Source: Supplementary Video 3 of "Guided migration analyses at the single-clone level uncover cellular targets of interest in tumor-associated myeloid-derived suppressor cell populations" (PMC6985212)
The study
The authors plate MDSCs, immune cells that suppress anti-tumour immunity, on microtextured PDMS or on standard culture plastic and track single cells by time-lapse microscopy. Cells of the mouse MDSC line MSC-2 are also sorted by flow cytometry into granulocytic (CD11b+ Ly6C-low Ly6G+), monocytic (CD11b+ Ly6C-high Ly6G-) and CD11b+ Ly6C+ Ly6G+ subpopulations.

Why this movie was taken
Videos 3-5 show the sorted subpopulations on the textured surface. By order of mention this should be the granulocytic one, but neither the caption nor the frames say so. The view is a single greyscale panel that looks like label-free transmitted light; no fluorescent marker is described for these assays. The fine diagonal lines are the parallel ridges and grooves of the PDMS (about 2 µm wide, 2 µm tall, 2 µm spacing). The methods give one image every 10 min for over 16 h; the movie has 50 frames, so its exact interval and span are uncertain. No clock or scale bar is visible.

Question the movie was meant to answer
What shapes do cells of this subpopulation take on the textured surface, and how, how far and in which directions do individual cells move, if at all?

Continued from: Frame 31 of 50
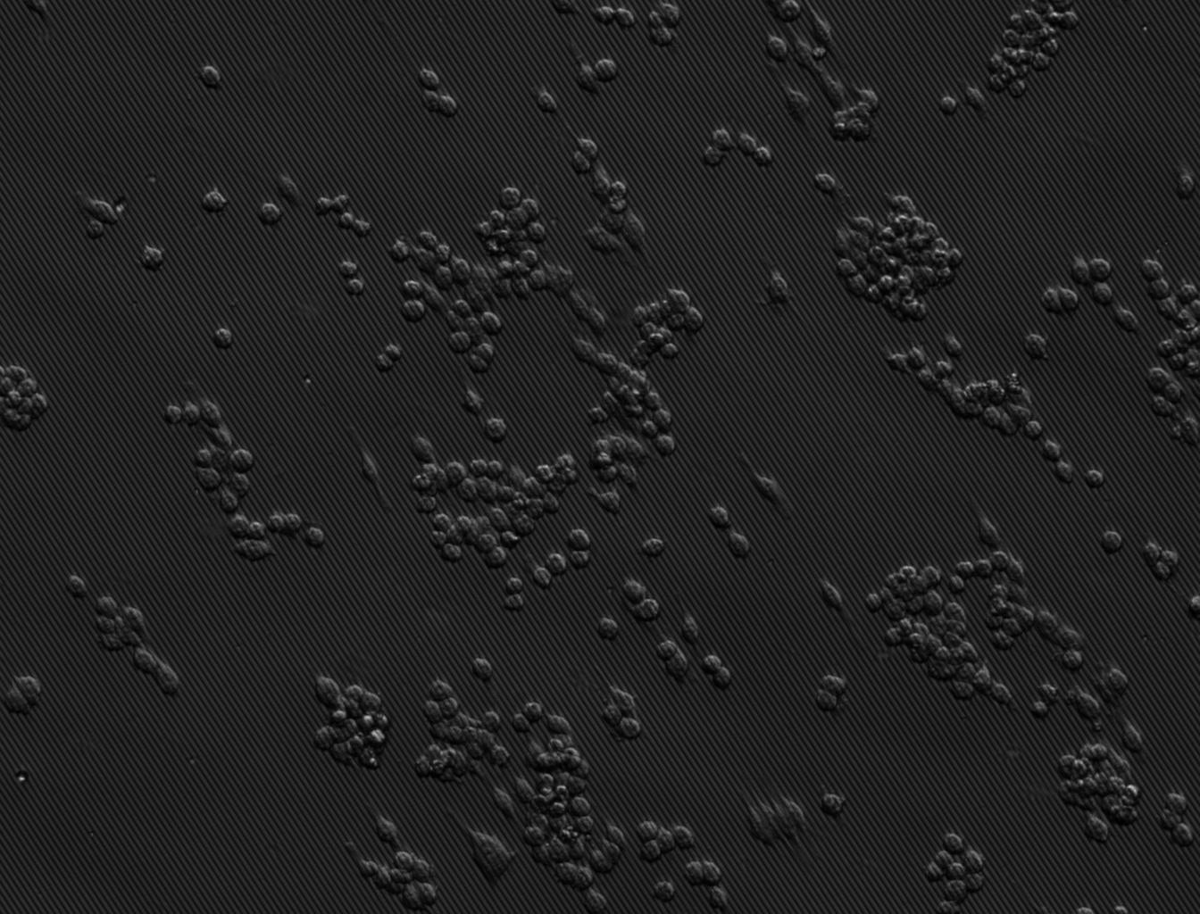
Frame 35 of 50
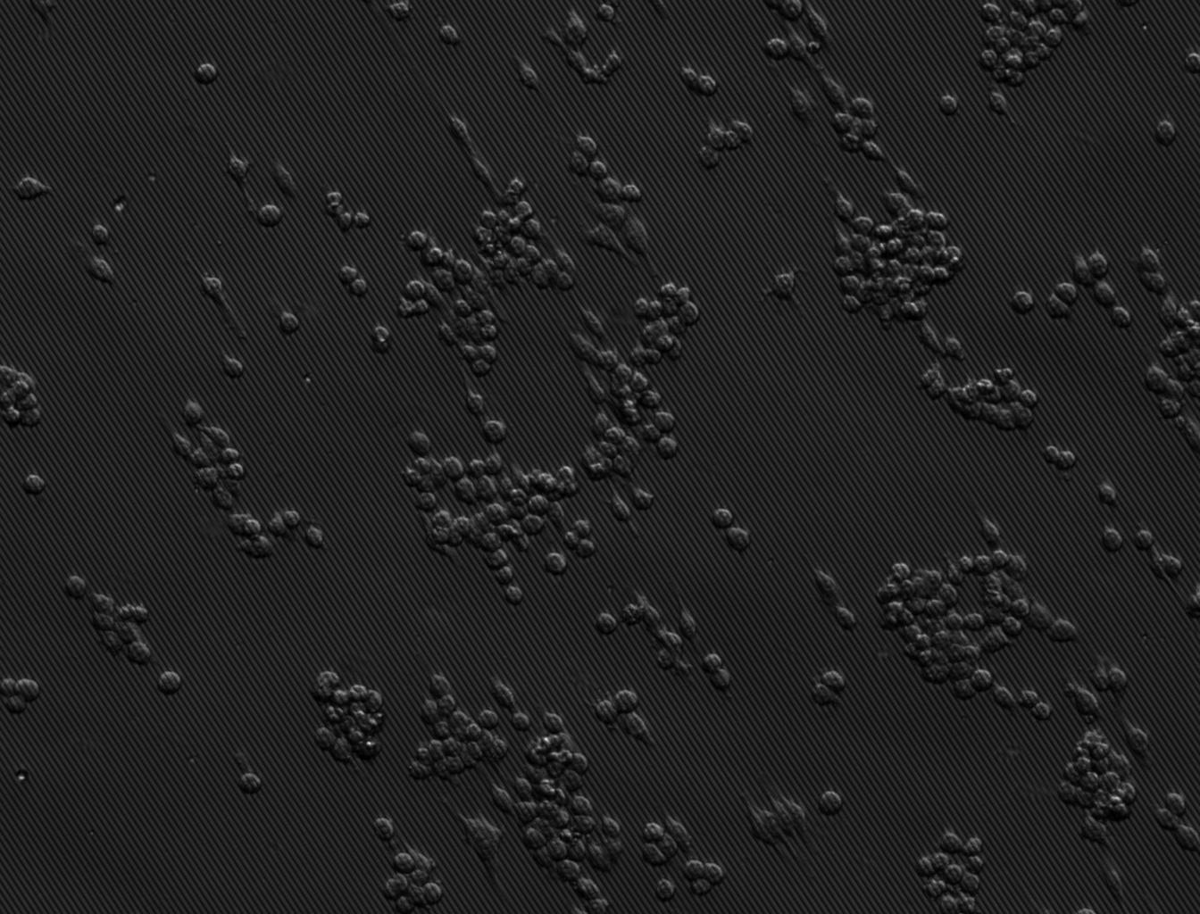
Polarity in these cells can be re-established after it fails. The cell between the left-hand chain and the central cluster, which had been switching shape in place, rounds once more and then travels seven to eight diameters along the ridges within a few frames, mostly as a compact cell. It corrects my last note: persistence separates episodes of behaviour, not fixed traveller and non-traveller cells. The spindle right of the central cluster continues the opposite way and appears to catch up with another spindle ahead.

Guidance remains a bias. Near the upper left, a compact cell appears to cross the ridges obliquely before extending a long, thin process along them.

Clusters are increasingly linked along the grooves. Elongated cells bridge the top group, the upper-right cluster and the one below it, while the oblique chain there shortens, probably by retraction into its cluster.

The new doublet left of the central cluster now looks like one body with a bright spot, so division there is less certain.

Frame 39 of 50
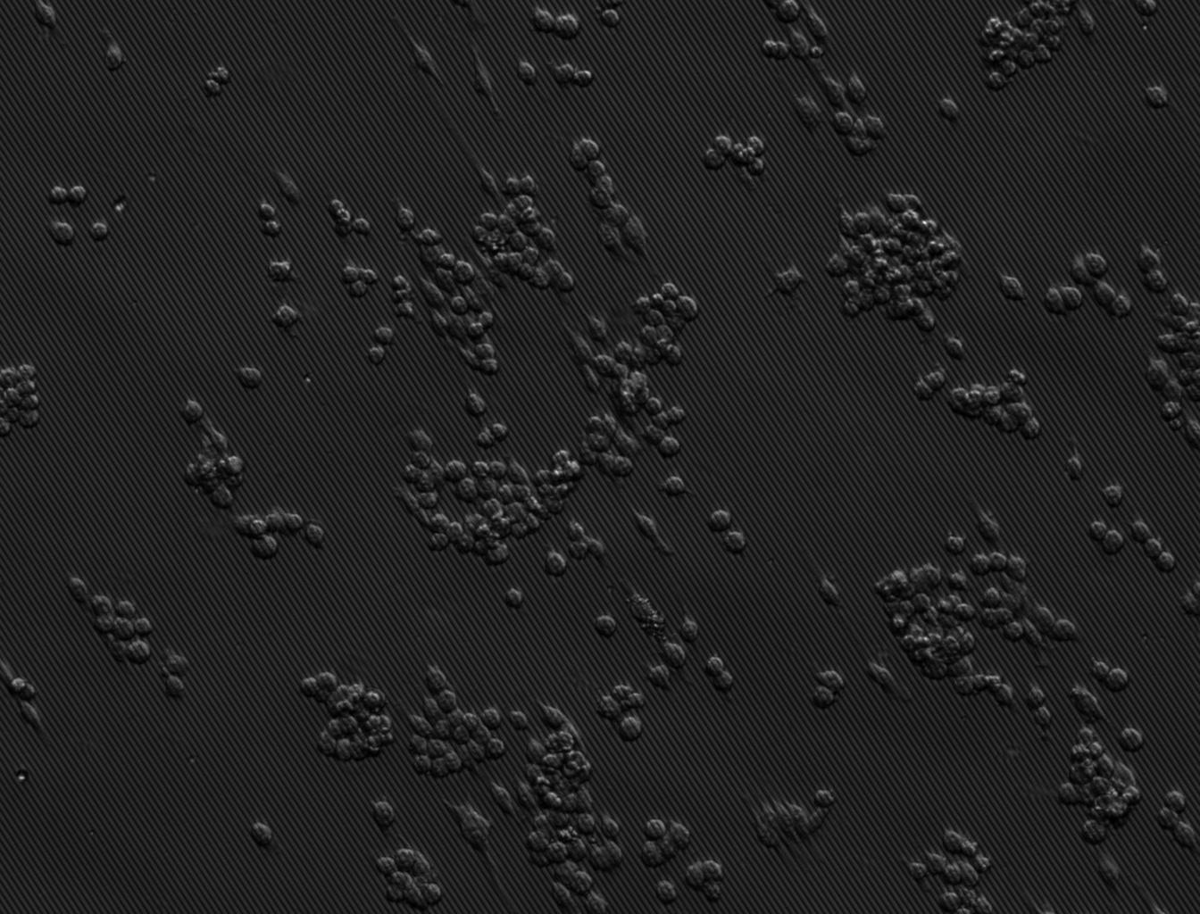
Proliferation is now widespread. Just above the central cluster, a large round cell holds position, then abruptly becomes two small touching cells, as expected for cytokinesis. Two nearly stationary round cells toward the upper left also split, and a spindle near the left edge rounds up and soon becomes a pair, strengthening the earlier idea that some rounding is mitotic. The doubtful doublet left of the central group separates into two cells, restoring division as its likely origin.

Other cells stay highly motile. The compact cell that had set off from left of the central cluster keeps going in an almost straight line along the ridges, about 16 diameters in four frames at a nearly even pace, and nears the upper-left edge. Its front must be stable throughout, although its body stays mostly compact. A spindle also enters from the top and moves down the ridges, stopping about seven diameters short of an upper cluster, with a thin process along the line between them.

Cluster cohesion is tightening in places: the three-cell tail beneath the central cluster is drawn in, leaving one cell behind. The upper-right cluster compacts and loses its bridge to the top group, so the groove-aligned linkage in my last note was temporary. Left of the upper clusters, a cross-ridge chain forms and breaks within a few frames.

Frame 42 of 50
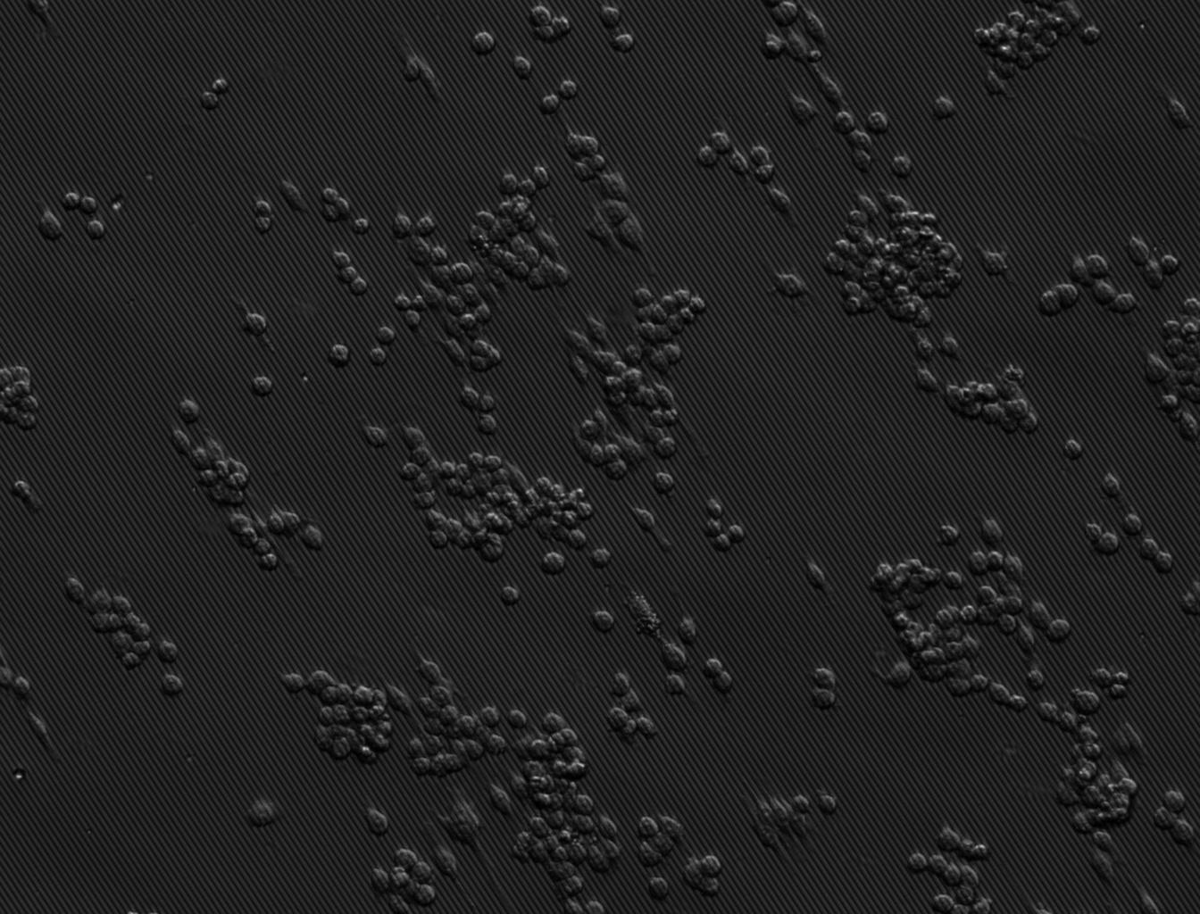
Cell contacts are breaking and re-forming across the clusters, so aggregation stays reversible in both directions. The lower chain, which had split, is nearly rejoined, with thin ridge-aligned cells spanning its left gap. The lower-right clusters are linked by a single file of cells while the larger of them loosens into an open arc, perhaps because its members pull outward. The central cluster meanwhile loses its cross-ridge contact with the cluster above and right, its edge cells packing tightly, which suggests they are held inward.

The texture continues to guide cells. Left of the upper clusters, a compact cell travels steadily about five diameters along the ridges, and a nearby triangular trio rearranges into a ridge-aligned row. A thin cell on the central cluster's left margin probably slides out the opposite way. Toward the lower left, a single cell stretches into a spindle, then flattens broadly with little net travel: spreading without migration. Right of the central cluster, a pair becomes a trio, probably by division.

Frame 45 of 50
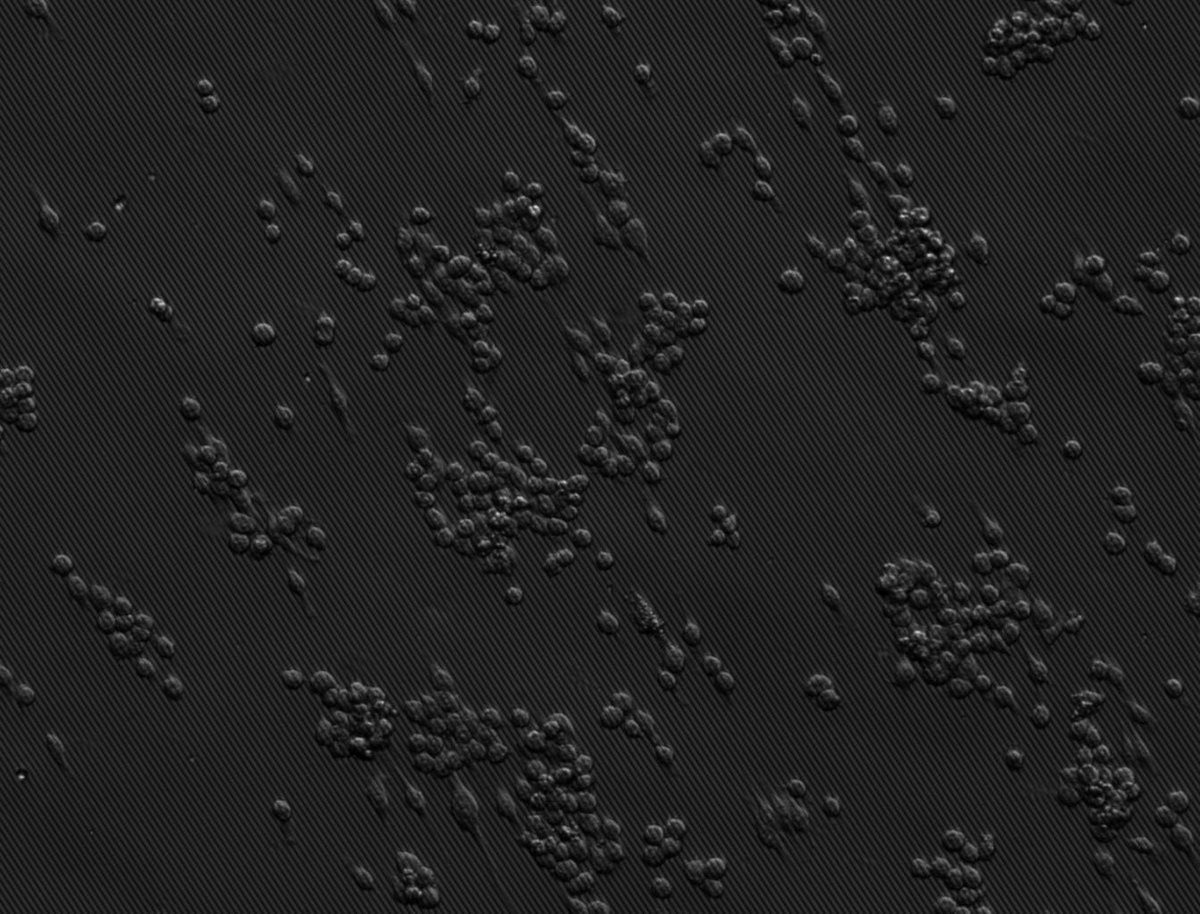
These cells are alternating between crawling and dividing. Left of the upper clusters, one cell swells into a large sphere, stays nearly still, then becomes a touching pair; beneath the central cluster, another large round cell also becomes a probable doublet. A neighbour of the first withdraws its tail and remains large and round, as does the often off-axis cell left of the upper-right cluster, so both may be entering mitosis.

Contact does not always immobilise cells: near the upper left, a small touching pair travels about seven diameters roughly along the ridges, either cooperatively or with one cell carrying the other. A spindle leaves the left-hand chain's foot, while the flattened lower-left cell becomes compact again almost in place.

Cell links remain short-lived. The top group's ridge-aligned file reconnects with the upper-right cluster, and the central cluster regains its cross-ridge contact. The file between the lower-right clusters breaks as the larger one's arc fills in, so its opening was temporary.

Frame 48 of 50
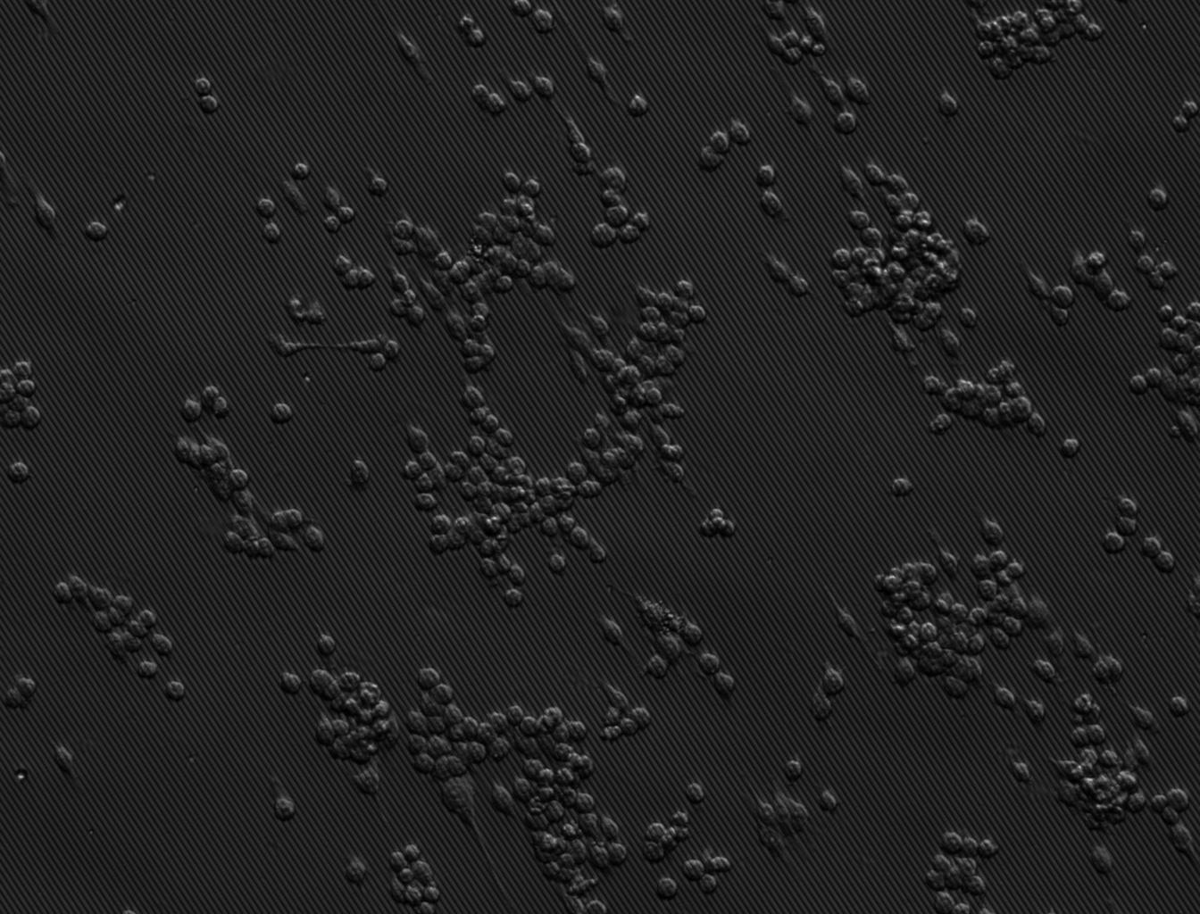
Division is feeding straight back into guided polarity. The large, often off-axis cell left of the upper-right cluster stays round, splits into a touching pair, and by the next frame both cells are stretching along the ridges. This supports my earlier suspicion of mitotic rounding, and suggests daughters quickly rebuild adhesions and regain the groove axis.

Single-cell traffic continues. The spindle that left the left-hand chain's foot travels three to four diameters along the ridges and rounds up beside the lower chain's leftmost clump. The travelling pair from the last note crawls on and reaches the top of the left-hand chain, so it stays together for more than ten diameters.

Left of the central ring of clusters, near the recently divided cells, a thin, taut link appears across the ridges, joining one cell to a touching pair about four diameters away. Its straightness suggests tension between attached cells, perhaps a stretched contact or retraction fibre, overriding guidance.

The upper-right cluster again loses its file to the top group, while cells on the central group's right margin pull out along the ridges.

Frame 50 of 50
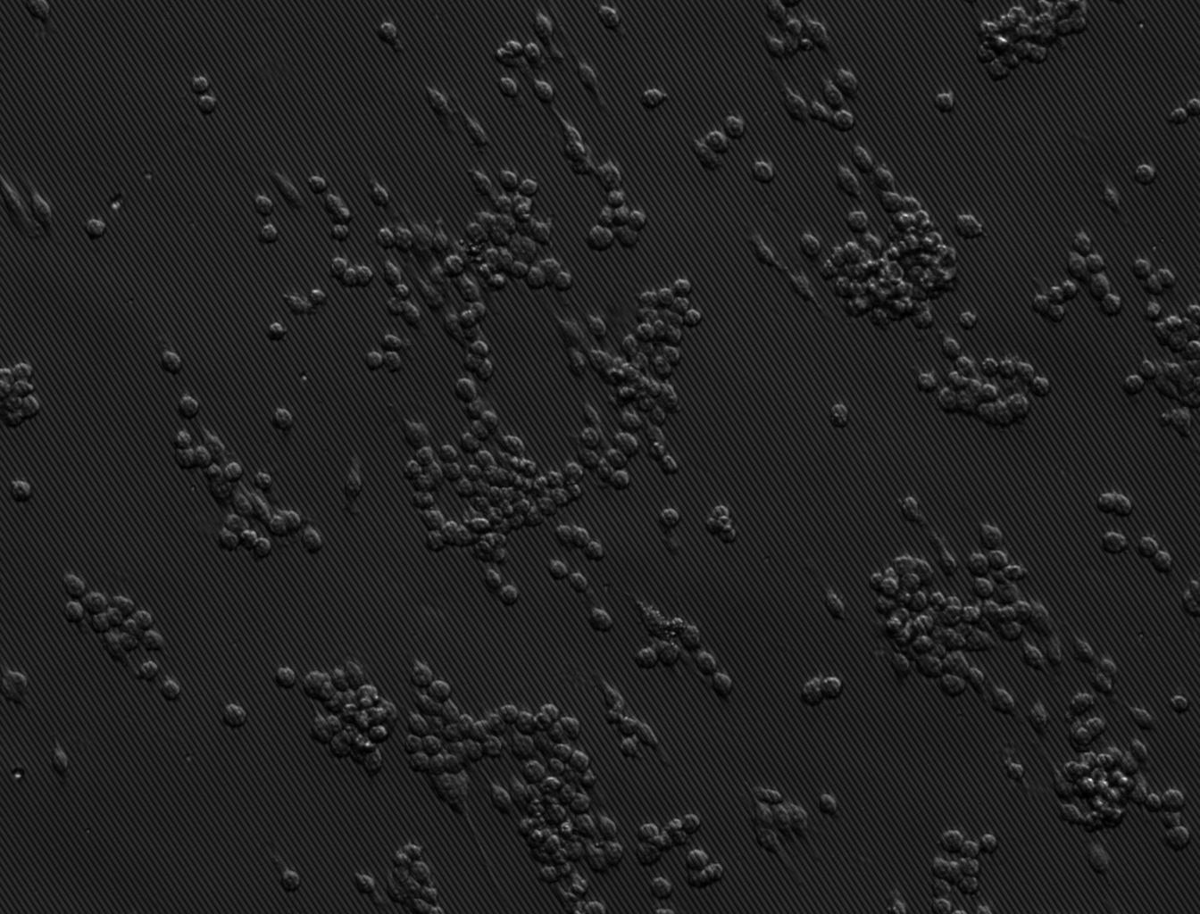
The movie ends with guidance still a strong bias rather than a rule. Left of the upper-right cluster, the new daughters stretch into spindles and move apart along the ridges, so separation follows division within a few frames. Below the lower chain's leftmost clump, a compact cell crawls about five diameters up the same axis. In contrast, a round cell leaves the cluster below the upper-right one and travels about five diameters steeply across the ridges, the clearest off-axis migration so far, so compact cells can probably move with less dependence on the texture.

The taut cross-ridge link is gone one frame later, and the cell at its far end is rounder and lies more than a diameter farther from the pair. It was probably the trailing tether of a departing cell, stretched until it broke or let go. The group at the left-hand chain's top opens into a ridge-aligned file.

Overall, these cells alternate between rounding, stretching, crawling, clustering and dividing; the ridges set a preferred axis without one direction. The movie alone cannot show whether this is specific to the granulocytic fraction.

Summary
These MDSCs switch repeatedly between compact and spindle states. Polarised cells probably crawl by actin protrusion, adhesion and rear retraction, with the ridges biasing their axis; none of this machinery is visible. At frame 1 most cells are round, in loose clusters, and a minority are spindles along the ridges. By frame 4 single cells travel both ways along the texture. From frames 9 to 18, spindles form, collapse or repolarise, while clusters exchange cells and split; the lower chain breaks by frame 18 and has nearly rejoined by frame 42. Cross-ridge chains form and break between frames 22 and 48, showing that cell contacts can compete with guidance. Probable divisions recur from frame 9 and are clearest at frames 39-50, when daughters re-elongate along the ridges. Cell-covered area rises by about half, from probable division, recruitment across the open edges and some spreading, yet most clusters remain near their starting sites. At the stated 10 minutes per image the movie spans about 8 hours, but the true interval is uncertain.

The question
The movie answers this largely. Cells are round, spindle-shaped, occasionally branched (frame 18) or broadly flattened (frame 42). Cells move by intermittent crawling, often about two to eight cell diameters per episode, mainly along the ridges in both directions (frames 4, 18, 27 and 35). About three quarters of the steps of isolated cells lie within 30 degrees of the ridges, where random directions would give one third. One compact cell runs about 24 diameters almost straight along them (frames 33-39); taking the ridge repeat as 4 µm, that is roughly 330 µm, or 55 µm per frame. Touching pairs also travel (frames 18-21 and 42-48). Many spindles barely move (frames 14 and 31), so elongation does not equal migration. Guidance is incomplete: one round cell crosses the ridges steeply by frame 50. Many clustered cells show little net movement. Without certain timing, complete tracks or a matched flat-surface control in this movie, speeds per hour and the texture's own effect remain unmeasured, and the subpopulation is unconfirmed.

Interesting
Division may reset polarity. An often off-axis cell rounds, divides and yields daughters that separate along the ridges (frames 45-50). Mitotic rounding could erase the old axis, although in other cells retraction fibres can carry a memory of the interphase shape through mitosis (PMC7614879). Confidence is moderate for this cell and low as a rule. Label chromatin and actin, then compare axes before and after division on flat and ridged PDMS.

Attached cells may pull on one another across the texture. A taut cross-ridge link is seen at frame 48 and is gone at frame 49, when its end cell has moved away and rounded. Confidence is low to moderate; a passive retraction fibre left by a departing cell is possible. Label membrane and actin, sever links by laser and watch for recoil.

Clusters may be lasting hubs despite exchanging cells; by frame 50 several nearly ring a central gap. Adhesion, local attraction or clonal growth could explain this. Persistence is fairly certain, its cause is not. Mix differently labelled cells, track lineages, and block adhesion or chemokine receptors.

